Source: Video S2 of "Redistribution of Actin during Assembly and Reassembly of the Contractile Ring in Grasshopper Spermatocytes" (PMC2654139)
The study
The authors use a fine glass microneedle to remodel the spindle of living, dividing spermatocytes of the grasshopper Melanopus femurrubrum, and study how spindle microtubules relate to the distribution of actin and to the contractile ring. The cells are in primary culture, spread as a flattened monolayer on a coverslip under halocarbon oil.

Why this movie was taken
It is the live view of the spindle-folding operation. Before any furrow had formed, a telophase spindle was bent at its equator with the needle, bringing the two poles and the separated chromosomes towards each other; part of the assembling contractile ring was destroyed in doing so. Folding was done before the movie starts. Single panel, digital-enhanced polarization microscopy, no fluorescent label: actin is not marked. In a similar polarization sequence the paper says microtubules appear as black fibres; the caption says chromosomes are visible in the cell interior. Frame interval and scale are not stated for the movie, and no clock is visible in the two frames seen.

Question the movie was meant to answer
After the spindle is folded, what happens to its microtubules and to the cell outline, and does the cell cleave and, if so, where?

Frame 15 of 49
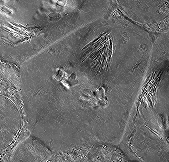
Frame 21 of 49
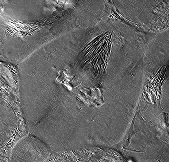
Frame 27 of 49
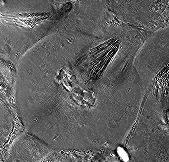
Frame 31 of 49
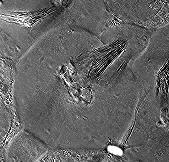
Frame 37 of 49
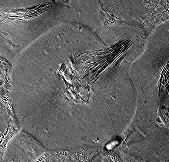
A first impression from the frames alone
Separate dark streaks appear beside the long margin before it folds sharply, then travel inward with it and merge into the bundle. Seen: faint streaks parallel to the bundle are present by about frames 14-15, multiply by frames 24-25, sharpen beside the indentation by frames 27-36, and join the bundle by about frame 41. The opposite margin has no equally clear streaks, and its sharp notch comes later. Inference: these may be peripheral microtubule bundles that promote or stabilise furrowing on that side, with the difference in streaks explaining the order of ingression.

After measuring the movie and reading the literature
Fibres reach the cell edge before furrowing
In one insect cell whose division spindle was folded, fine fibres reach the cell edge shortly before it folds in and are then swept into the main fibre bundle, but fibres lie at both edges, as the paper's own figure shows, and both edges start moving in at nearly the same time.

The causal reading did not survive. When a grasshopper spermatocyte's spindle is folded, its fibres regrow as one bundle and the cell pinches around it. The first reader saw dark streaks beside the long margin, found none as clear opposite, and suggested that this difference explains which side furrows first. Tubulin labelling and one-sided removal of the streaks would be needed to prove this, and neither can be done from a movie. The test that can be done goes against it: in the one folded cell available, streaks lie at both margins. The published 11-min panel shows them, one at each arrow; frame averages show the second; and with equal smoothing the left streak is as strong as or stronger than the right at frames 10-20, though its window may include some bundle edge.

The furrow order is also less marked than it looked. The two distal margins turn inward about two frames apart, and reach half their travel at frames 20 and 23 on one line, 22-23 and 25 on another.

What is seen and kept (1 of 1 cell): the right-hand streak is plain from about frame 14, although by the stricter measure it is weak until about frame 14 on the clearest line and frame 22 on another. It moves from 31.5 to 15 px from the bundle axis between frames 14 and 36, first staying 7-12 px inside the margin and then leaving it for the bundle, and is gone as a separate line by frames 39-41. Contrast steps at frames 26-27 and 40-41 exaggerate the sharpening and the merging.

A third streak reaches the lower-left corner without any notch. If it is the same kind of fibre, reaching the cortex is not enough to make a furrow. In Video S1 loose fibres lie beside only one of two bundles, although the paper says that both bundles furrow together. That also speaks against streaks setting timing.

The streaks are most likely outlying microtubule bundles, perhaps carrying mitochondria. This rests on the authors' legend and on tubulin staining of other, fixed cells. Whether they guide the furrow or are dragged by it is untested.

The source paper already reports the core: microtubules reach both margins at 11 min and a furrow starts there at 23 min. Contact followed by furrowing is also known in Drosophila spermatocytes (PMC4029619). What remains is the inward sweep, a small lag and a furrow-free streak, minor detail from one cell.

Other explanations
1. Mitochondria: thread-like mitochondria rebundle with microtubules in these cells. For: short sharp segments at f14-22 and the similar fibre in S1. Against: diffuse grey band around it at f22-36. About 0.3 that the sharp core is a mitochondrion on a microtubule track.
2. Actin cables or membrane folds: fixed cells show actin aligned with microtubules (Fig. 2C f, g), and isolated microtubules carry actin toward the cortex (Fig. 7). Against a fold: the streak lies 7-12 px inside the margin, parallel to the bundle, and later parts from the margin. About 0.1 as main source.
3. Passive dragging: the streak tracks the margin at first, then converges on the bundle; fits as well as an active role. About 0.5, cannot be separated.
4. Optics: polarization contrast depends on fibre angle and focus; a bundle in S1 flips from dark to bright as it rotates. About 0.5 as contributor to apparent differences.
5. Geometry or neighbouring cells cause the 2-3 frame lag. Not tested.

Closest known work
PMC2654139 (opened; the source) is nearest: same cell, streaks and statement that microtubule arrival at both margins coincides with furrowing. Left over: inward sweep and merging, a small lag, a furrow-free streak, all from one cell.
PMC4029619 (opened, passages): Drosophila spermatocytes; peripheral microtubules touch the equatorial cortex, bundle, and ring proteins and furrow appear there, about 5 min after contact. Same sequence, unmanipulated and labelled.
PMC12013513 (abstract only): unilateral ingression in C. elegans via anillin/RhoA; different cause.
PMC7349700, PMC9016623 (abstracts only): unilateral Dictyostelium furrows in aster-free spaces.

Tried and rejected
Fixed-box oriented line filter: margin halo and bundle edge dominate, so it cannot date onset; usable only for the lower-left streak. Left margin trace on d=14 jumped to the bundle edge, so only d=20 and d=26 are used. First contrast comparison used unequal smoothing; repeated equally, which weakened the early right streak and raised the left. The left window may include part of the bundle's dark flank or margin halo (values are already 9-16 at f4-8), so its exact onset is not claimed; frame averages and the published panel are the firmer evidence. S1 kymograph too faint. Frame-to-minute mapping not made; 0-52 min over 49 frames suggests about 1 min per frame if even.

